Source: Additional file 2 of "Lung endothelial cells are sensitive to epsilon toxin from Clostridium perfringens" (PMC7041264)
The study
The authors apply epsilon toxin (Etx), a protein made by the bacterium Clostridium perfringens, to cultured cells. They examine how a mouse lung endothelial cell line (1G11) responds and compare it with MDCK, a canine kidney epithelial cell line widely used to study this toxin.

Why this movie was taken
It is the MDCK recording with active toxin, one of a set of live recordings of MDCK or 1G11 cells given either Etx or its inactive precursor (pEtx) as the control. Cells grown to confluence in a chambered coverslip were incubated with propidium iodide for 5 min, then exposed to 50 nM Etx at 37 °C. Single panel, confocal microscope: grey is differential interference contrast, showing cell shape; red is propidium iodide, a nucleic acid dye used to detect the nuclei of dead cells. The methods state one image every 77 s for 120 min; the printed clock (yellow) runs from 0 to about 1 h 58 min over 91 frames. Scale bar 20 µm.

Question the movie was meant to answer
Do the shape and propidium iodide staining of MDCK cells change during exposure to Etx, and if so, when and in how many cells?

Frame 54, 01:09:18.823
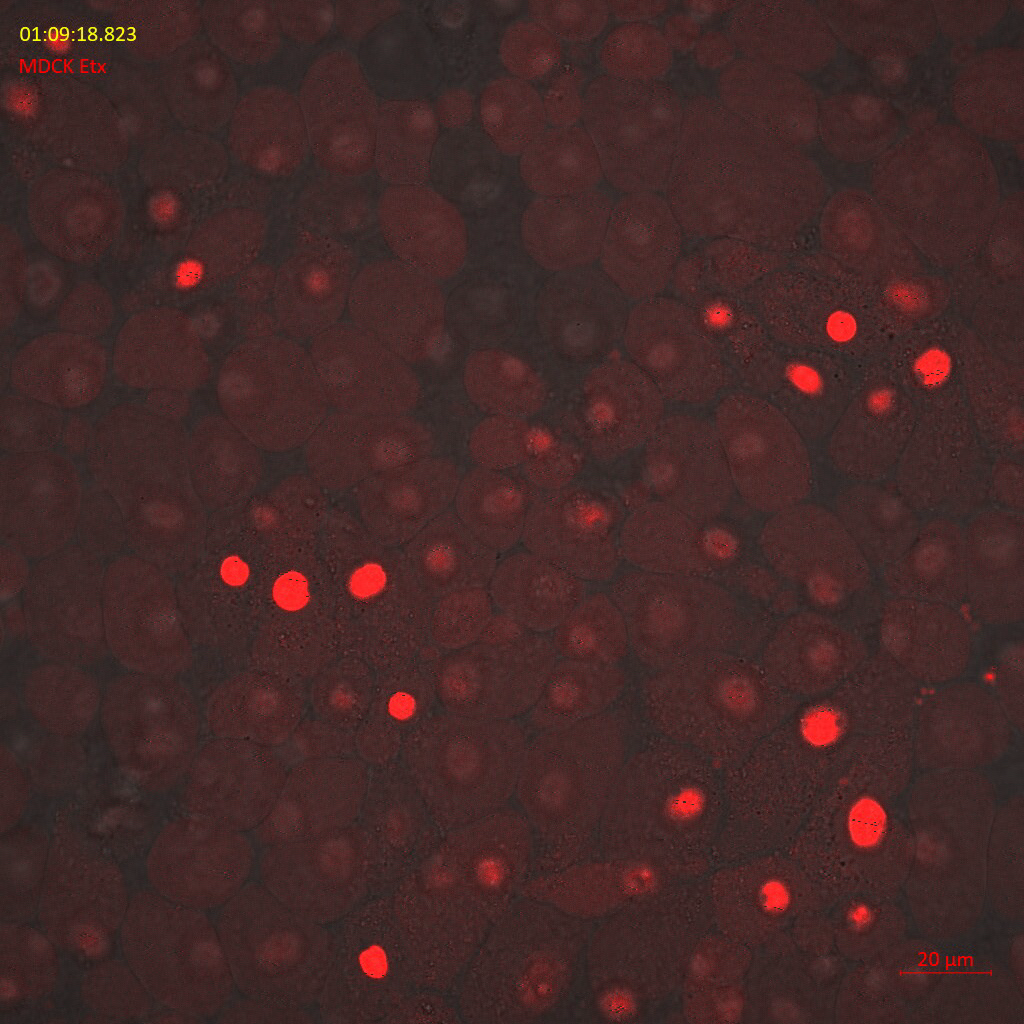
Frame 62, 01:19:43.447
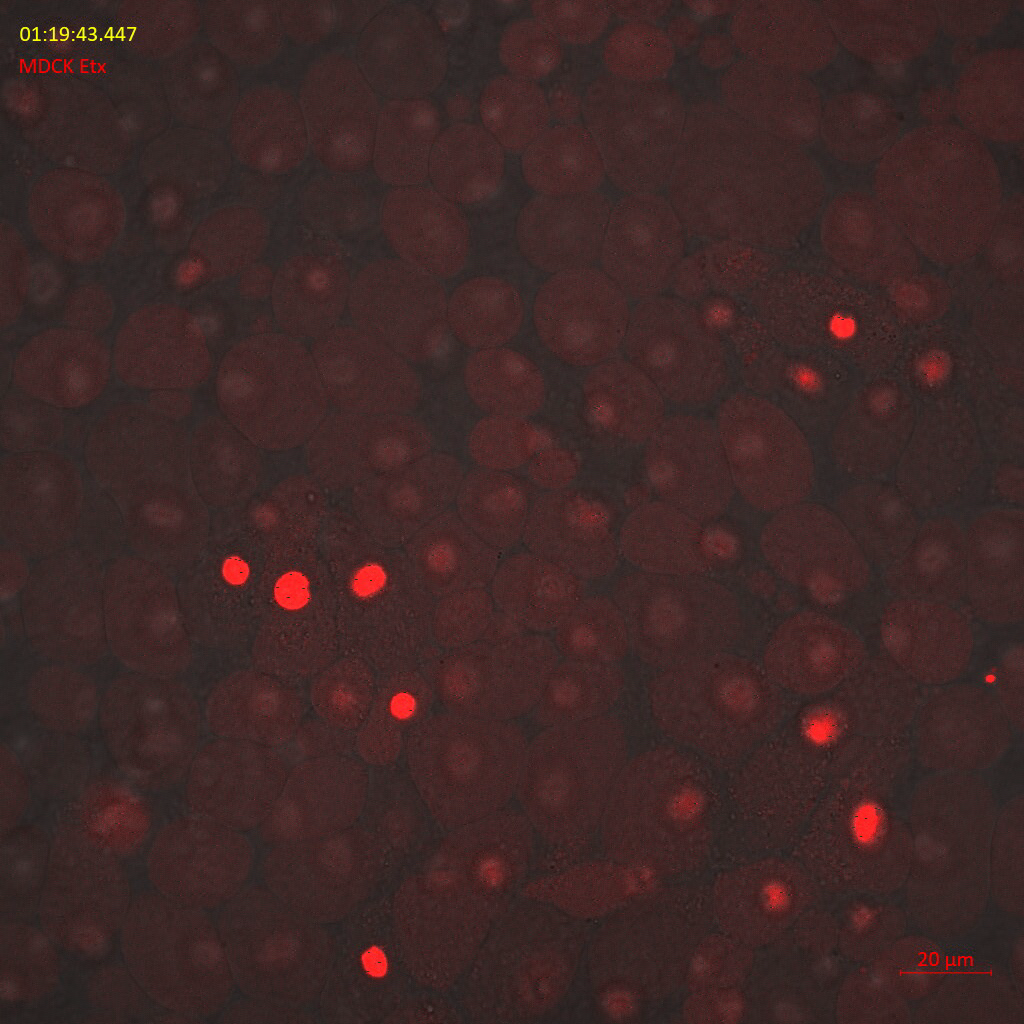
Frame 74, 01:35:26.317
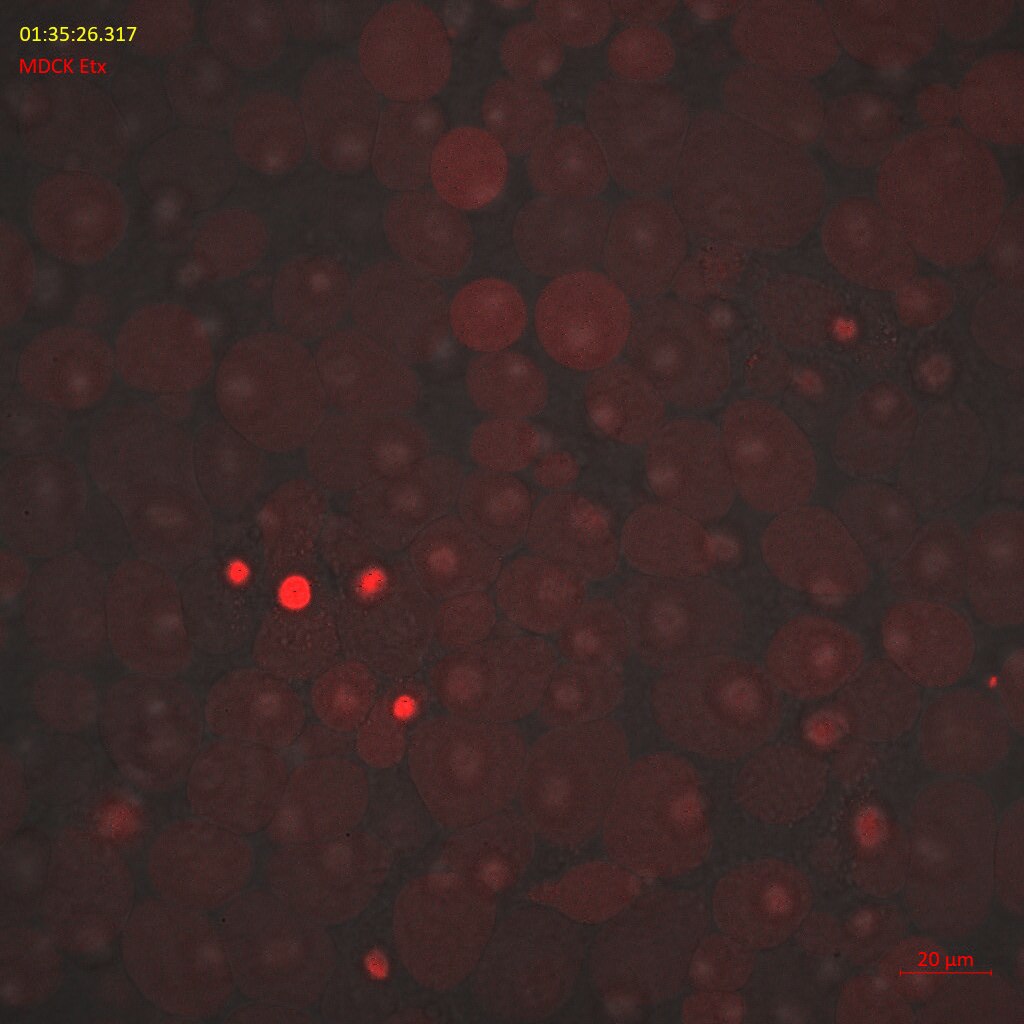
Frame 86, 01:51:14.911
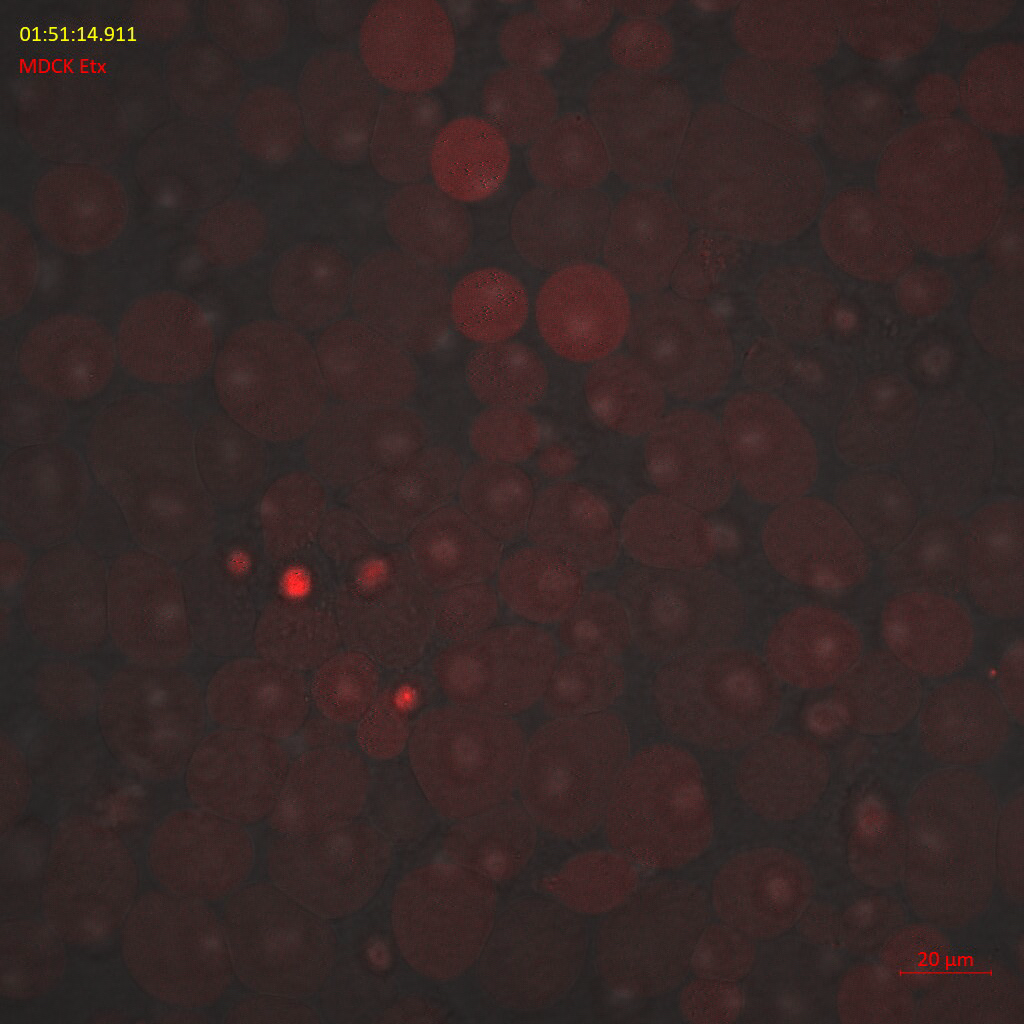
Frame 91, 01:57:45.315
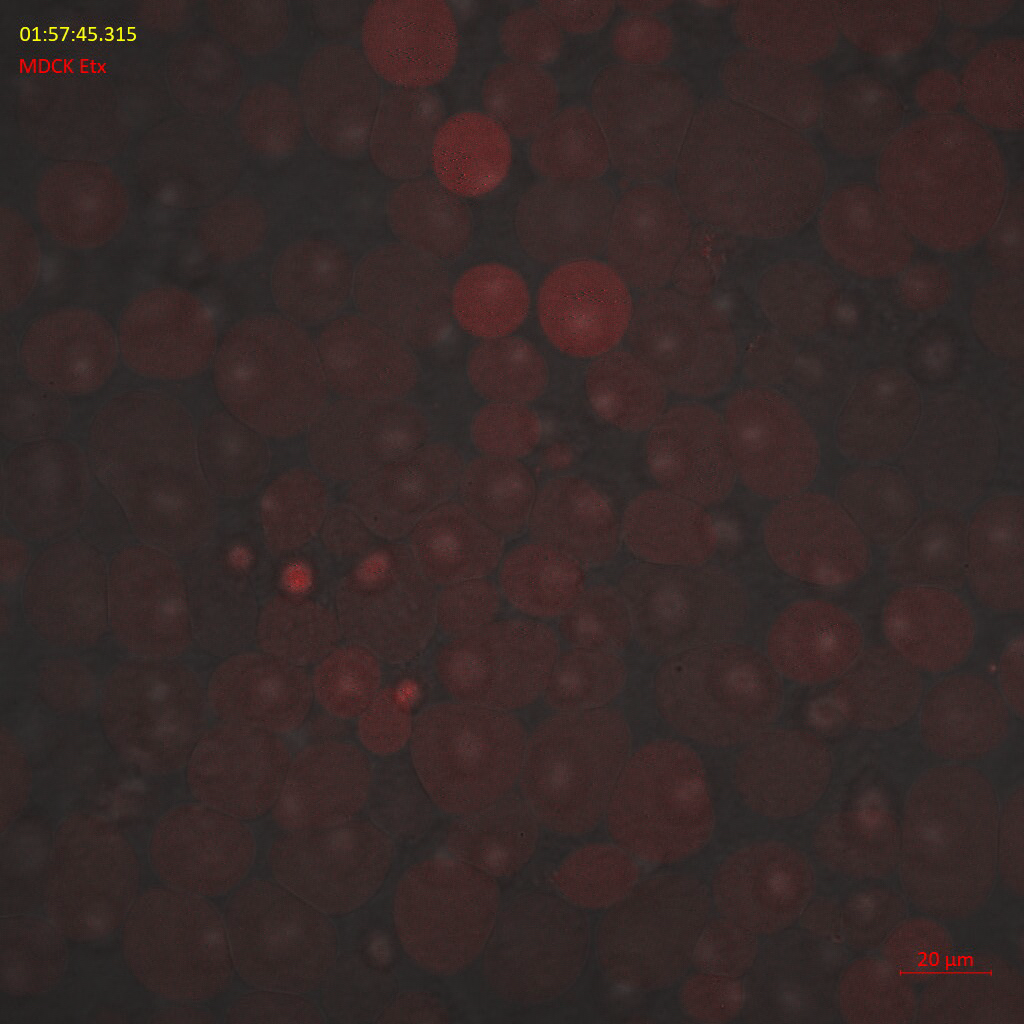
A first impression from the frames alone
The last cells to admit propidium iodide end as the brightest, evenly stained, nearly spherical cells while their neighbours fade. Seen: the dark upper-centre cells at frame 54 match surrounding signal by about frames 62-65. They then keep gaining even, cell-wide stain without a jump and hold it to frame 91, while other cytoplasm fades. Cells side by side under the same light diverge, so bleaching or focus alone does not explain it. Known: propidium iodide binds RNA as well as DNA. Inference: late leakers may retain RNA that early leakers have lost, or may leak through smaller openings that admit dye but hold back large molecules. A third option is redistribution of a limited dye pool toward fresh binding sites. Timing of failure would then set the type of necrotic end state, not only its date.

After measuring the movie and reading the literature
Last cells to leak stain mostly end brightest
In one sheet of kidney cells exposed to a bacterial pore-forming toxin, four of the five cells that held out longest against a dead-cell dye ended stained evenly and about two and a half times brighter than the typical cell, while the fifth faded; why is untested.

Two limits come first. The cause cannot be tested here: no RNA, DNA or protein marker, no z-stack, no bleaching control, and no second MDCK toxin movie. And the rule has an exception: of five late cells, four end brightest and one fades to 11 units.

Epsilon toxin opens most MDCK cells in this field by about frame 45. A cluster of four at upper centre had not yet filled. By frames 52-54 at least three already looked domed while darker than their neighbours, so shape change began before much dye entered.

What followed is real. The four then filled without a jump and ended at 36-49 units, against a median of 17.5 and a maximum of 27.2 in 71 other measured cells. Meanwhile the field mean halved from frame 55 to 91. Neighbours under the same light moved in opposite directions, which global bleaching, focus or display changes alone do not produce.

The first reader's refuting test was whether onset is unrelated to final signal. It is related: rho 0.72 in 75 cells and 0.67 without the four, across four thresholds and after allowing for shape, area and position. Part of this may be trivial, since later cells had less time to fade. Three of the four lie 5-6 residual standard deviations above the trend of the others; the top-edge cell lies only 1.8 above. The faded fifth cell was not in the segmentation, so the correlations omit it.

Aligned on onset, the four gain dye no more slowly than others for ten frames, then separate: earlier cohorts plateau and decline, these hold. Haze between cells passed the onset threshold late in the movie, so the alignment is approximate. Slower dye entry through smaller openings gains no support. Retained binding material is the best inference, at about 40%, but shorter fading time, cell height and a finite dye supply remain open. Even staining is not distinctive: 19 of 71 others were as even.

The 1G11 toxin movie is near saturation and cannot test the point; the inactive-toxin controls lack field-wide uptake.

The paper's one figure of this experiment, Fig 4, shows MDCK at 40 minutes, before these cells leak, and the passages I read treat the dye as a dead-nucleus marker. The nearest paper I opened shows the dye entering MDCK nuclei under this toxin, without following individual cells. What is left as new is a link, in one field, between when a cell fails and how much cytoplasmic stain it keeps. It is worth repeating with z-stacks, RNase and a protein-retention reporter.

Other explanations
1. Shorter time for bleaching or washout in later cells (about 30%). FOR: most cohorts decline from about frames 52-60, and extracellular signal falls too (5th percentile 11.6 to 3.7). AGAINST: the four keep rising through this decline and pass the median age-matched level of every earlier cohort. It could explain most of the trend in the other 71 cells, but not easily the four.
2. Taller or rounder cells in one optical plane (about 15%). FOR: the four are round, DIC nuclei blur as cells dome, area has a modest negative beta (-0.24 to -0.27), and there is no z-stack. AGAINST: 26 other round cells end at 10-27 with rho 0.66 to onset; radii change little from frame 70 to 89 in the four and in most compared cells, though a few fading cells changed by 5-7 px.
3. Redistribution of one finite dye addition (about 10%). FOR: bright nuclei fade as other cells fill; PI was added once. AGAINST: total signal falls; it also needs more binding sites in late cells. Excess dye was not tried.
4. Smaller openings (about 5%). Dye entry is not slower; retention of large molecules untested.
5. Nuclear DNA spread through the cell body: not excluded, counted within the best explanation.

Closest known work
Nearest, opened in passages: PMC10048941: PI enters ETX-treated MDCK and stains nuclei, fixed time points and flow cytometry. Same toxin, cell line and dye; no per-cell timing or later fate. Left as new: the per-cell link between PI onset and final cytoplasmic PI, in one field. 
Others, opened in passages: PMC5983268, review: ETX gives swelling, blebbing, ATP depletion, smaller nuclei and PI uptake; nothing on late cells. PMC2705182: C. septicum alpha-toxin moves HMGB1 from nucleus to cytoplasm and medium, a precedent for staged loss; no PI timing link. PMC4726729: delta-toxin necrosis by flow cytometry. Not opened: PMC5007472 (abstract), PI time-lapse in bacteria. That PI also binds RNA is established knowledge. Seven searches found no paper with this link; the search covers titles and abstracts only.

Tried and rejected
- Saturation or threshold artefact: the four end at 36-49 of 255; the onset-final relation holds at four thresholds.
- Drift: 0-3 px between frames 31 and 76; 9 px from 76 to 91, small beside cell radii.
- Shape, area or position as sole driver: rejected by rank regression.
- Bright nuclear phase as driver: the relation is present in cells with it (rho 0.73, n=30) and without (0.55, n=41).
- Late onset as sufficient: rejected by the fifth late cell.
- Two further dark patches at the right edge stay near 3-9 throughout and look like gaps between cells.
- Bleaching calibration: the PI-bright cell in the pEtx movie fell from 81 to 51 (frames 30-90) but moved and grew, so it is inconclusive.
- 1G11 test: inconclusive because of near-saturation.

